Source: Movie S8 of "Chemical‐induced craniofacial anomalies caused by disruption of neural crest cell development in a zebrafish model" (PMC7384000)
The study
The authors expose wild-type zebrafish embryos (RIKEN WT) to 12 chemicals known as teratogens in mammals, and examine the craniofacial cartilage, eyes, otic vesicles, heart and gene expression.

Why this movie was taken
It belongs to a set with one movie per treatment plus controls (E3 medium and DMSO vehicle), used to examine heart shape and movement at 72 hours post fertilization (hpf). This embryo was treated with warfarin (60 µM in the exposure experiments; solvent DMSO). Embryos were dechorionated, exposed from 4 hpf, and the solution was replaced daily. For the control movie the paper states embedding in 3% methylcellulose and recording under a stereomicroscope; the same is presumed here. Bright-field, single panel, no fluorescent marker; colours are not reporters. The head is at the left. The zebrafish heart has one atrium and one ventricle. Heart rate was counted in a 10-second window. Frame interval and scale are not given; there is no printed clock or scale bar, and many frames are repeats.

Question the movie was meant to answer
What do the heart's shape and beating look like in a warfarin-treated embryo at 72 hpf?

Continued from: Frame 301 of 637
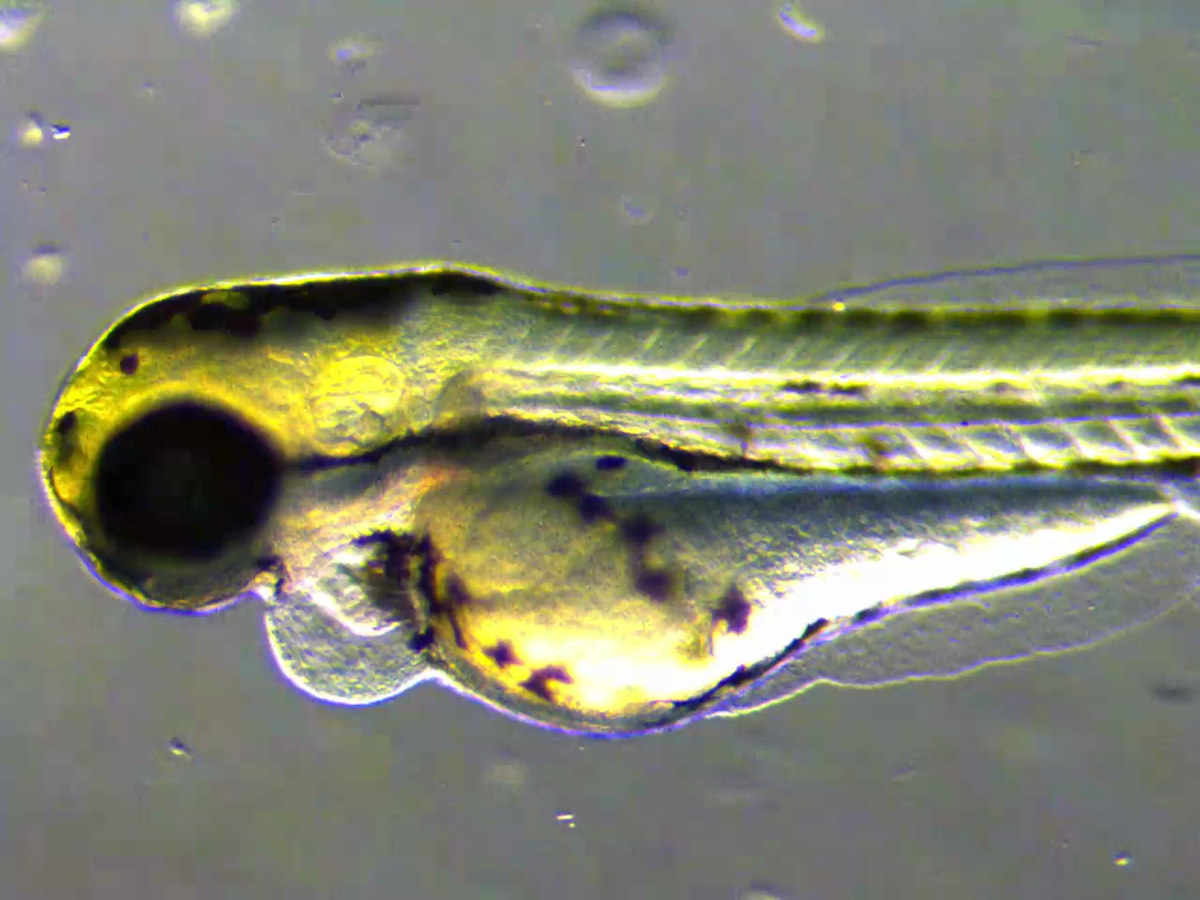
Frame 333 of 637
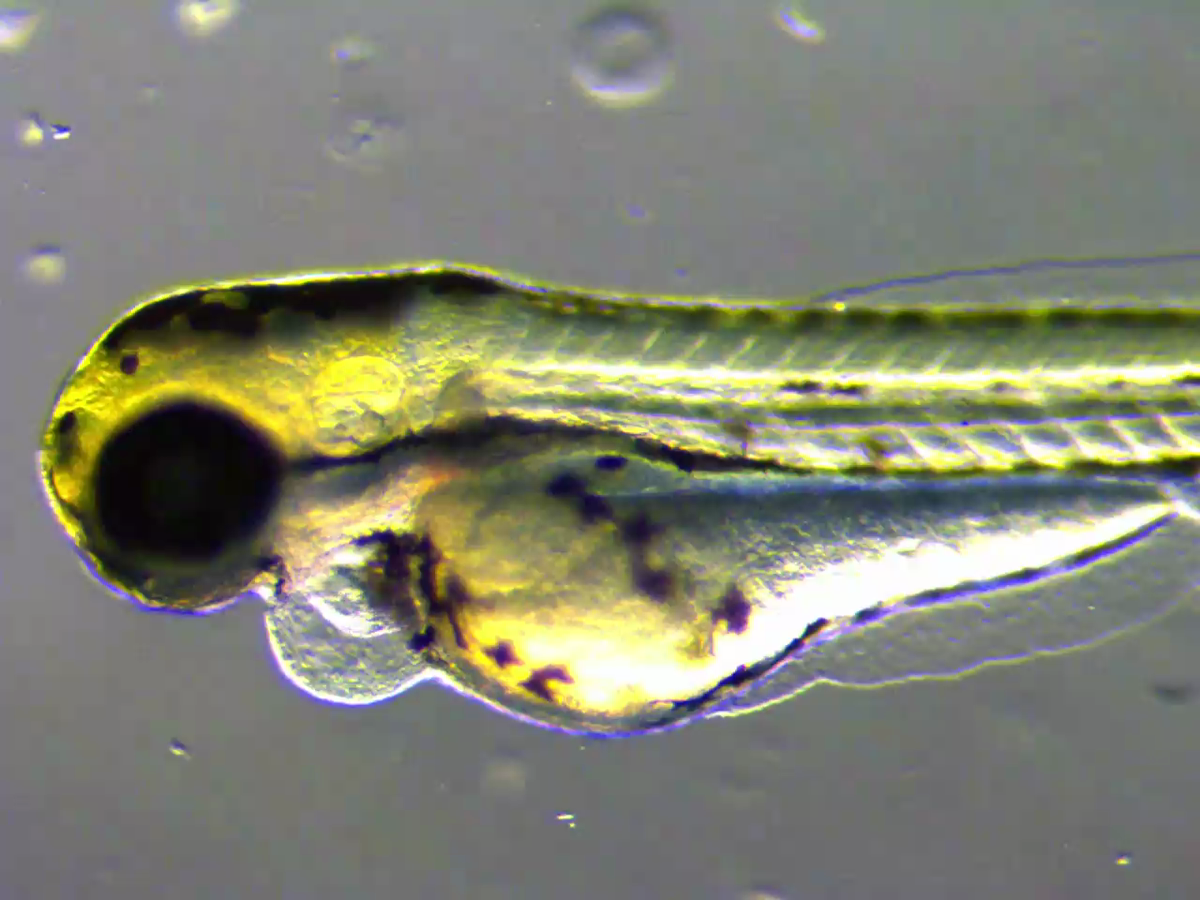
The heart contracts and relaxes on schedule, opening twice in this interval. The presumed ventricle springs open just after the start, folds up, draws in and opens again, and by the current frame its bright folds are crowding back as the chamber shortens after that filling. The myocardium therefore returns each time to the broad form seen from the beginning of the movie. The tissue among the pigment cells does not vary in tone with the beat, so atrial emptying cannot be read from it.

The pericardial fluid stays translucent, with no obvious red pool or clot. Because warfarin impairs clotting-factor maturation, bleeding into the sac is a reasonable concern, but the distension looks more like oedema than a large haemorrhage; a small bleed could escape this view. The sac and the reddish patch hold steady, while texture in the aorta and cardinal vein keeps moving, so circulation to the trunk continues alongside the oedema.

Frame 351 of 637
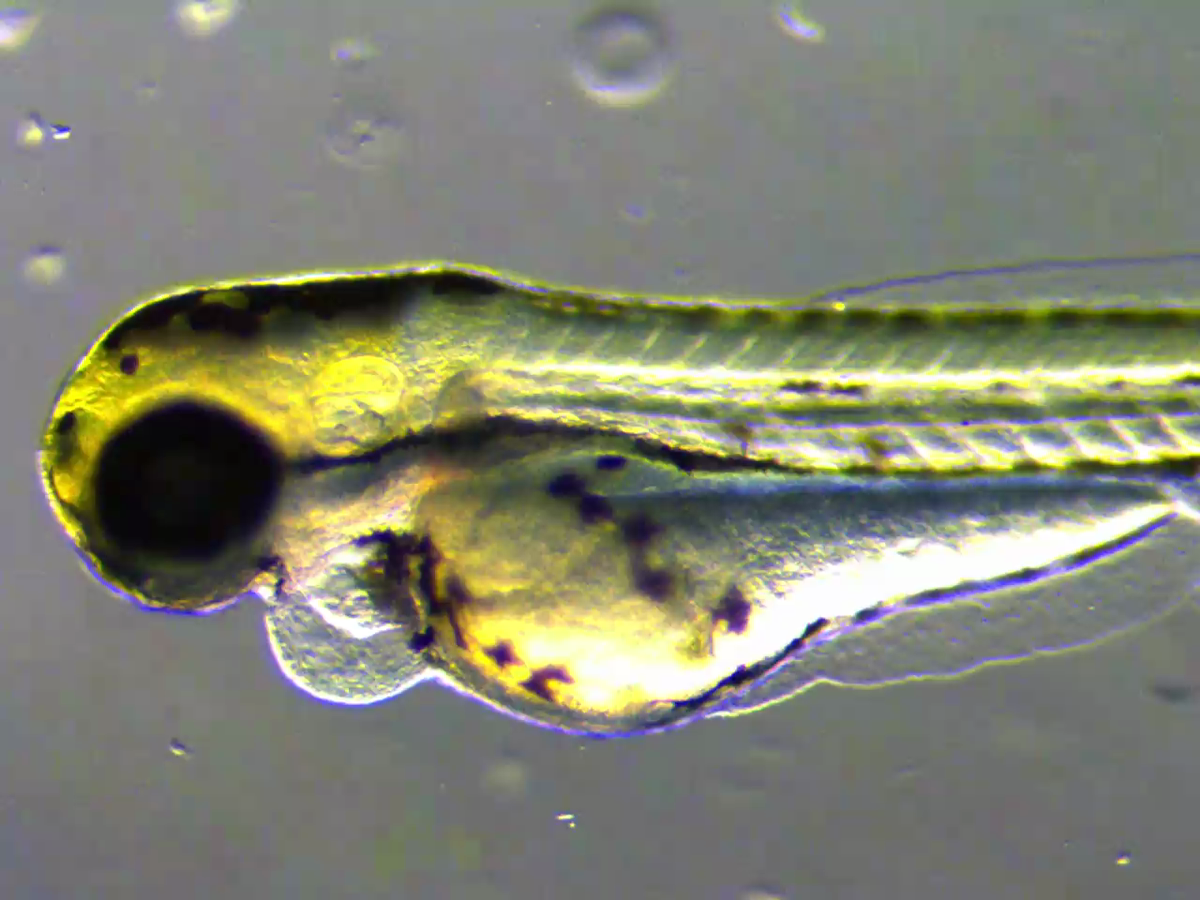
The heart makes one more full beat, and the presumed ventricle is in the last part of its open phase. From the folded form it first draws in its throat-facing wall, then springs open a few frames before the end of the interval. In the current frame the fluid-facing rim is straight and sharply angled and a ring-like fold stands out in the interior, with shortening just beginning. The filling is as large and as quick as in earlier cycles, so nothing here suggests a shallow relaxation.

The ring-like fold appears only around the opening. It could be the junction with the atrium, the canal through which blood would enter, but without a chamber marker this is a guess.

The pericardial sac keeps its outline and the reddish patch above the heart does not pulse. Texture in the aorta travels clearly tailward over this stretch, so the open phase belongs to a beat that does move blood.

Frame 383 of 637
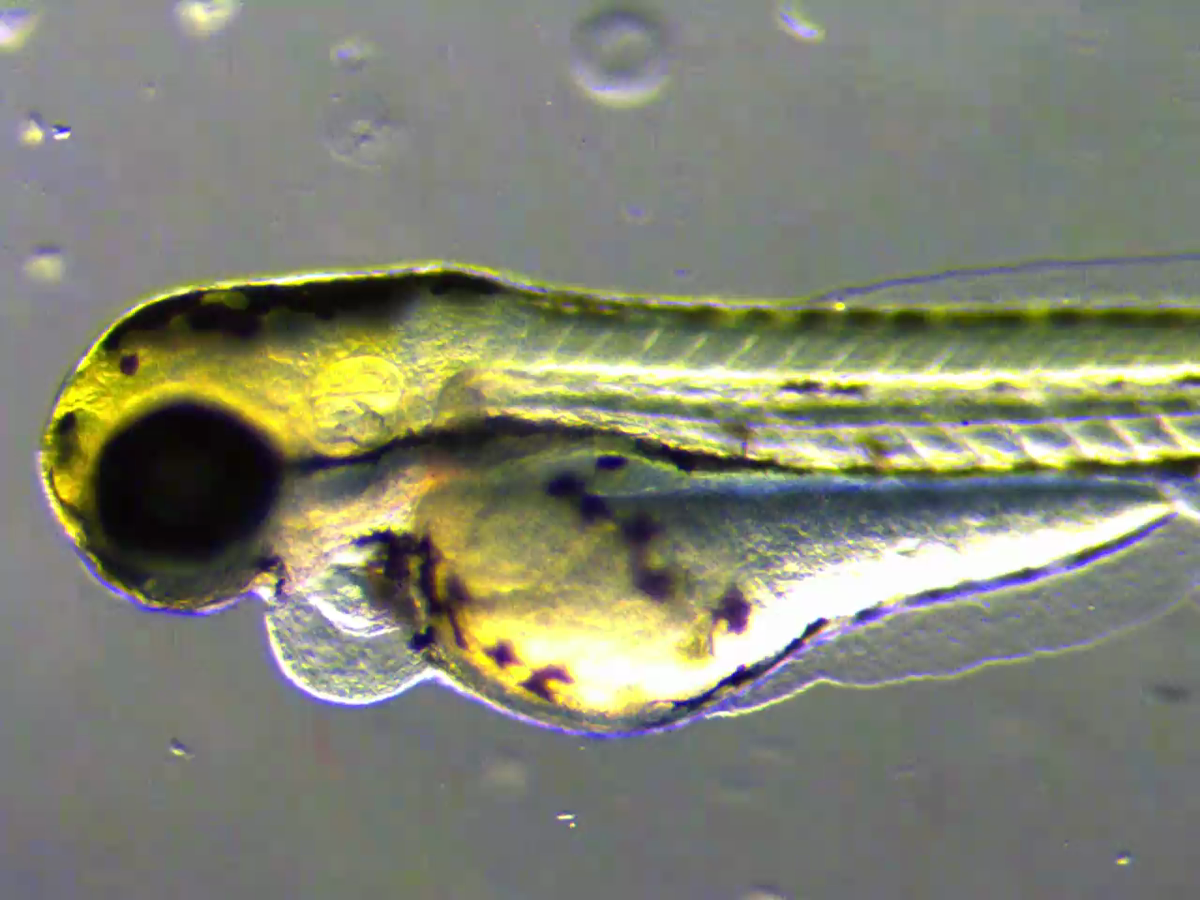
The heart completes the beat it was in and makes another. The presumed ventricle finishes folding, draws in its throat-facing wall, springs open about halfway through the interval, and has folded up again by the current frame. Its wall travels as far as in earlier beats, roughly a tenth of the eye's height, so the muscle is not losing contractility.

Pericardial fluid under pressure can resist chamber expansion, and poor output can in turn promote more fluid. In this heart the opening stays abrupt and unchanged from beat to beat, which argues against filling becoming progressively limited, but sac pressure is invisible and a moderate, constant restriction cannot be excluded.

The tissue among the pigment cells stays dark without a pale phase, and the reddish patch above the heart does not pulse. Movement in the trunk vessels continues, tailward in the aorta and headward in the vein, so some output persists despite the oedema.

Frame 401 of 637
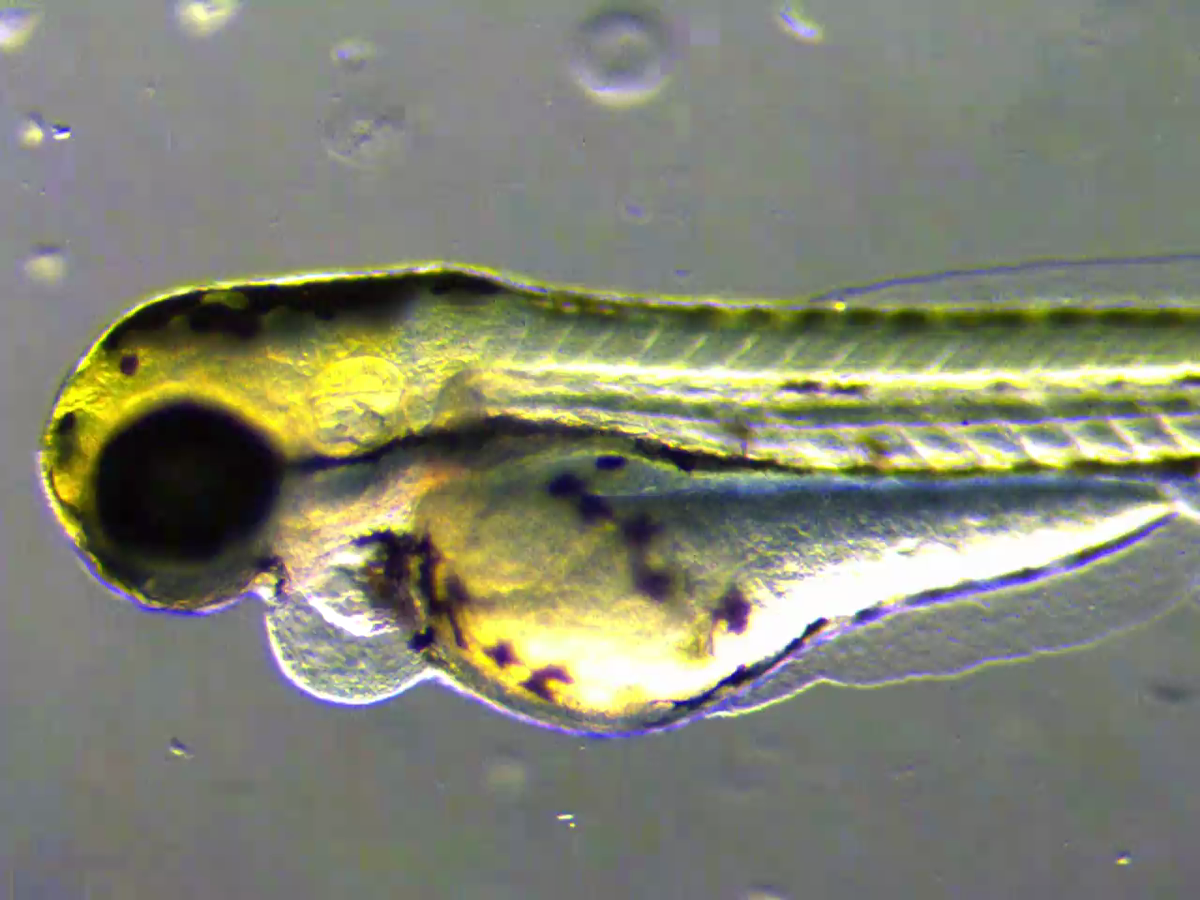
The heart passes through another full opening and is now shortening. The presumed ventricle goes from its folded state to a drawn-in one, springs open about halfway through the interval, and by the current frame its bright folds are crowding back and breaking up the grey interior. The crumpled form therefore follows a broad filling phase, as in earlier beats, and probably marks ejection: in the DMSO control red blood leaves the ventricle over the frames just after the abrupt filling step.

The tissue among the pigment cells beside the yolk looks somewhat browner in the current frame, but such shifts do not recur at the same point of other beats, so I would not read them as an atrium holding blood.

The pericardial bulge does not follow the wall inward, and the reddish patch above the heart does not pulse. Texture in the aorta still moves tailward, so this ventricle ejects at least some blood under warfarin.

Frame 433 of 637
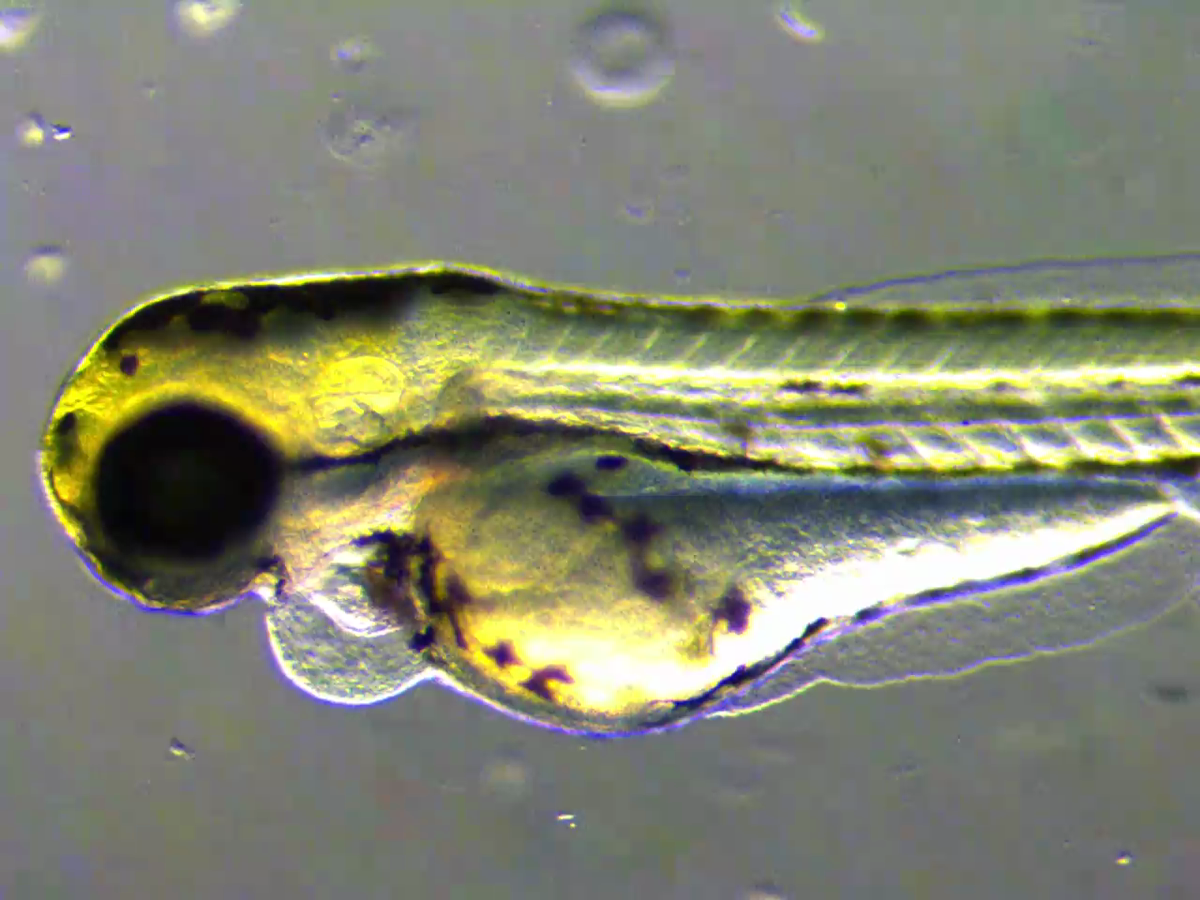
The heart completes one full cycle and is close to the end of it. The presumed ventricle draws in, springs open about midway, then folds, and in the current frame it is still compact, with its throat-facing wall beginning to retreat ahead of the next opening. The myocardium relaxes as fully as at the start of the movie, and the spacing from the previous opening is again close to 23 frames, so both rhythm and amplitude are holding.

The tissue among the pigment cells stays brownish whether the ventricle is open or closed. Its tone is therefore mainly that of fixed pigment or steady blood content, and it does not report atrial filling. What does move with each beat is the border between this tissue and the ventricle.

The pericardial oedema and the reddish patch above the heart do not change. The trunk vessels keep flickering while the muscle beside them is still, so blood continues to move there, although its direction cannot be read with confidence over this stretch.

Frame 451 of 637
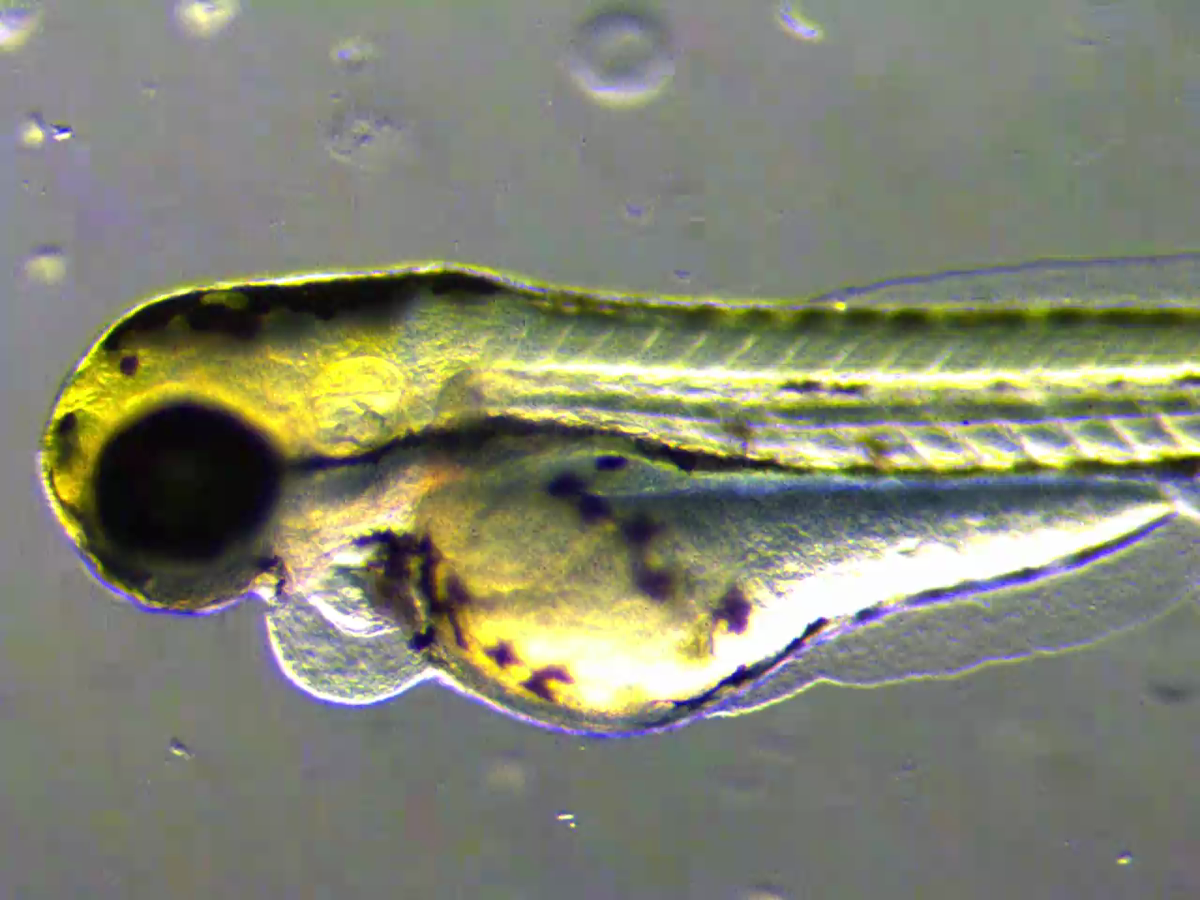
The heart makes one complete beat and returns to a folded state much like the previous one. Between the two, the presumed ventricle's throat-facing wall draws in, the chamber springs open to its broad form, and the bright folds crowd back together. The resemblance of the end points therefore hides a full contraction and relaxation rather than a pause, and the opening comes when the regular rhythm predicts it.

The tissue among the pigment cells stays brownish throughout, so there is no direct view of an atrium emptying as the ventricle fills. The abruptness of the opening still suggests active filling by an atrial contraction, because passive recoil alone would be expected to act more gradually; this remains an inference.

The pericardial sac keeps its outline and the reddish patch above the heart does not pulse. The oedema remains stable on this timescale while the trunk vessels continue to flicker with moving blood.

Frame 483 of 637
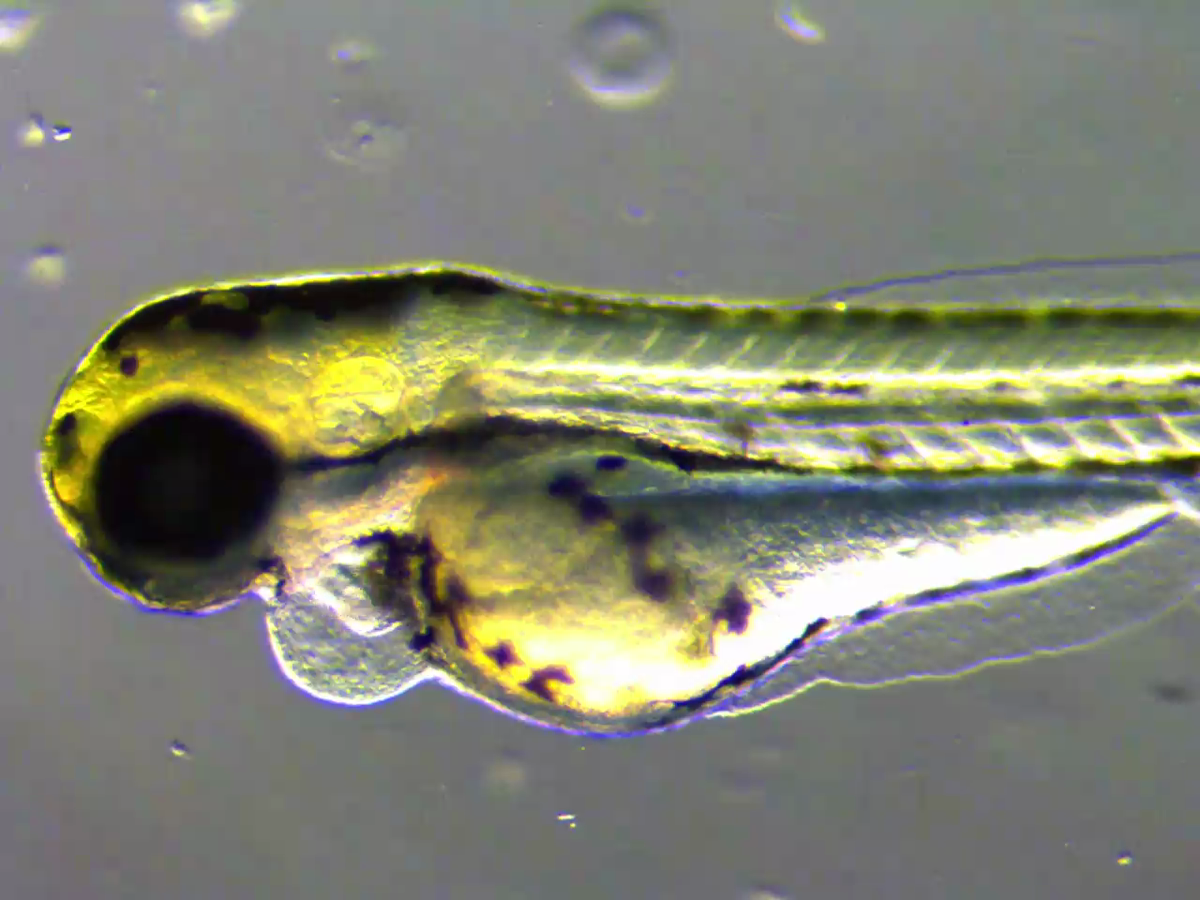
The heart completes another beat and ends with the presumed ventricle drawn in. From its folded state the chamber draws in, springs open to the broad form near the middle of the interval, folds, and by the current frame has its throat-facing wall pulled back toward the yolk, the last step before the next opening. The yolk-side end of the wall moves much less, so shape change is concentrated on the throat side, where the ventricle should lead into the outflow tract. That may reflect an uneven contraction or a heart anchored mainly at its yolk end.

The reddish patch above the heart drifts only slightly, as do other tissues in the field, so this is a change of image tone rather than blood arriving, and it neither travels nor pulses with the ventricle. The tissue among the pigment cells stays dark, leaving atrial emptying untested.

The pericardial sac keeps its outline. Texture in the aorta still travels tailward, so blood is leaving the heart although no ejection can be seen at the outflow itself.

